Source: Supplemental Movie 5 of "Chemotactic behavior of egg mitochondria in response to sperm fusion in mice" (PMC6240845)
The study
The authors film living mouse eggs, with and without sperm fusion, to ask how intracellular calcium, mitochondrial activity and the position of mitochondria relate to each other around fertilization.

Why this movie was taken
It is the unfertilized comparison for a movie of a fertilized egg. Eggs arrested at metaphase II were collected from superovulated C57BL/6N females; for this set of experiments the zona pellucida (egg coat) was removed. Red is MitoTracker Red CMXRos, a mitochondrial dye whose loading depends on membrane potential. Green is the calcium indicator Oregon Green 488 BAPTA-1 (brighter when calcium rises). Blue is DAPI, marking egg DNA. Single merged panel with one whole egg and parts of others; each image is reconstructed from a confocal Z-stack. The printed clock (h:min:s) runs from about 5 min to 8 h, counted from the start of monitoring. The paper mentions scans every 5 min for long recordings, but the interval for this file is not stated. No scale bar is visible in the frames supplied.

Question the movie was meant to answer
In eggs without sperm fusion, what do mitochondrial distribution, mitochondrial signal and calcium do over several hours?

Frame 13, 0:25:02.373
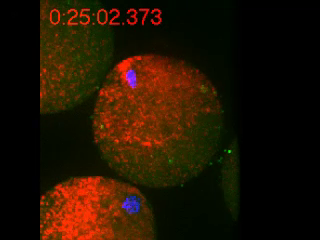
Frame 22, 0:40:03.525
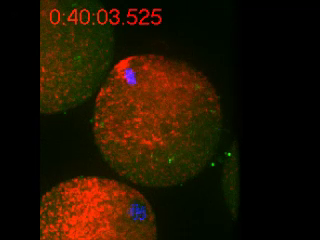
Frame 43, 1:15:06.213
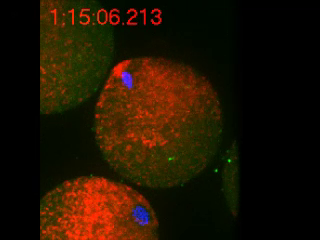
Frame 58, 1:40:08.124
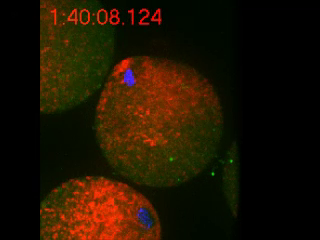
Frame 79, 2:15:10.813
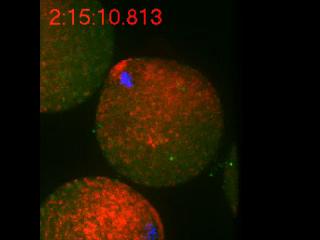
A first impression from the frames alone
Arrested egg slowly builds a lasting bulge over its spindle without anaphase or polar body extrusion. Seen: a shoulder over the plate is present by 25 min, grows for hours and becomes a rounded dome that lasts to 8 h, while the DAPI plate stays single. Known: the cortex over the mouse MII spindle is actin-rich, and in activated eggs it bulges during second polar body extrusion. Inference: this may be slow, non-activating protrusion of the spindle cortex, for example weakening of the surrounding cortex with egg ageing. The flank below the bulge is straight to slightly hollow and faces the upper egg's curved surface, so moulding by, or adhesion to, the neighbour is a serious alternative.

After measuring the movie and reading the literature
Unfertilized egg keeps a bump over its spindle
In the one unfertilized mouse egg that could be measured, a low rounded bump sits over the chromosomes for most of eight hours while they stay as one plate, but how much of its growth is real rather than the egg turning and its outline shrinking could not be settled.

The decisive tests could not be run: the movie is one projection, without Z-stack, actin or tension data, and without a matched isolated egg. The claim therefore covers one egg, the only one of this movie whose spindle-side outline is fully visible.

In that egg the bump is real. A circle fitted to the rest of the outline leaves a broad excess, about 50 degrees wide and centred on the metaphase plate. Its height rises from under 1 px at 5 min to about 8 px within an hour and 12 px at 5-6 h, then falls to 9 px. The course is the same in six channel and edge settings, although the peak ranges from 9 to 14 px. DAPI is one body at all 95 time points and lies nearly radially, consistent with a spindle parallel to the surface. No DAPI-bearing polar body forms; a faint disc above the egg is unidentified.

The growth is less certain. In the first 45 min the plate's projected distance from the centre goes from 44 to 53 px and central texture drifts 5-6 px, so the egg is probably turning into profile. That drift is less than full turning should give, and a rotation-only model underpredicts the first 30 min, so some early bulging may be real. After 45 min the rest of the outline loses 2.4 px of radius while the tip gains about 2 px, so about half of the later growth is shrinkage. Eggs were under a coverslip, and rounding of a flattened egg could cause it; this is inference. Late lowering coincides with the plate moving inward in projection, so it may be retreat or turning.

Moulding by the upper egg is less likely but open. A dark minimum remains between the eggs, though it is brighter beside the bump. The free side is also flattened, and the bump follows the plate. The lower egg shows only a slight shoulder, cut by the frame. None of five other movies is a matched control, and 0 of 5 gives a clear repeat.

The source paper prints this egg in Fig. 3D, with the shoulder visible, but the text read describes only mitochondria. Nearest opened paper: PMC3179692, where the chromosome-induced cap protrudes at anaphase onset; related work shows a polarized cortex in arrest and cones that never pinch off. What remains is a single-egg time course without anaphase, cause untested.

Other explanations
1. Genuine slow protrusion of the spindle cortex over hours (egg ageing, light dose or dye). For: early rise faster than the rotation model; about 2 px outward tip gain after 45 min with little texture drift. Against: half the later gain is radius loss; the tip goes back after 6 h; one egg. About 22%.
2. Moulding by or sticking to the upper egg. For: the bump lies beside it, the facing flank is straight, and the gap beside the bump is brighter than lower down (about 45-55 against 25-35 grey levels early), so contact is not excluded. Against: a local dark minimum remains at every level measured; the flank facing away is also flattened by 1.3-3 px; the bump follows the plate. No obvious bump faces the lower egg, by eye only, as that arc was left out of the fit. About 15%.
3. Coverslip compression or relaxation. Eggs were held under a coverslip; re-rounding would shrink the projected radius. It does not explain centring on the plate. As sole cause about 5%.
4. Abortive activation or artefact. Plate single at all 95 time points; bump in both red and green. Calcium was not measured here and 5-min scans miss spikes. About 3%.

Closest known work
Nearest opened: PMC3179692 (passages): chromosomes induce an actin cap/myosin II ring in MII mouse eggs, and the cap protrudes at the metaphase-anaphase transition. Same site; there it accompanies anaphase. Left as new: only a time course of a low bump, in one egg, without anaphase.
PMC8448345 (passages): in MII arrest the spindle is kept parallel to the cortex; protrusions form within minutes of anaphase.
PMC3690527 (passages): Cdc42/N-WASP/F-actin is already active over the chromosomes in MII arrest and is needed for second polar body protrusion. A possible driver.
PMC2746308 (passages): sperm chromatin induces a cortical cone that never pinches off and regresses. Similar form; sperm-induced.
PMC4440248 (passages): ageing review; MII exit, partial polar body extrusion, shrinkage. Here no exit is seen.
PMC6168559 (not opened, abstract): Cdk1 loss and protrusion with anaphase.
A 2010 study of cortical tension, recalled from memory, was not in the open collection. That resting MII eggs may bulge slightly over the spindle is general knowledge, not found in the passages opened.

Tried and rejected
Maximum-gradient edge tracing jumped to debris at some angles; replaced by threshold edges.
Circle residuals in the other movies caught debris and neighbours (for example 9-10 px at the wrong angle in Movie 1 before extrusion, 74 px in its first frame), so they cannot prove or exclude resting bumps. They do register the Movie 1 polar body (14, 23, 26 px), so a large bulge is detected; sensitivity to a low bump is not shown.
The rotation-only model cannot separate turning from outward plate movement. Texture tracking had a control for a flat shift only, not for a roll in a Z-projection.
Searches returned no paper reporting an hours-long MII bulge in titles or abstracts; closed papers were not covered.

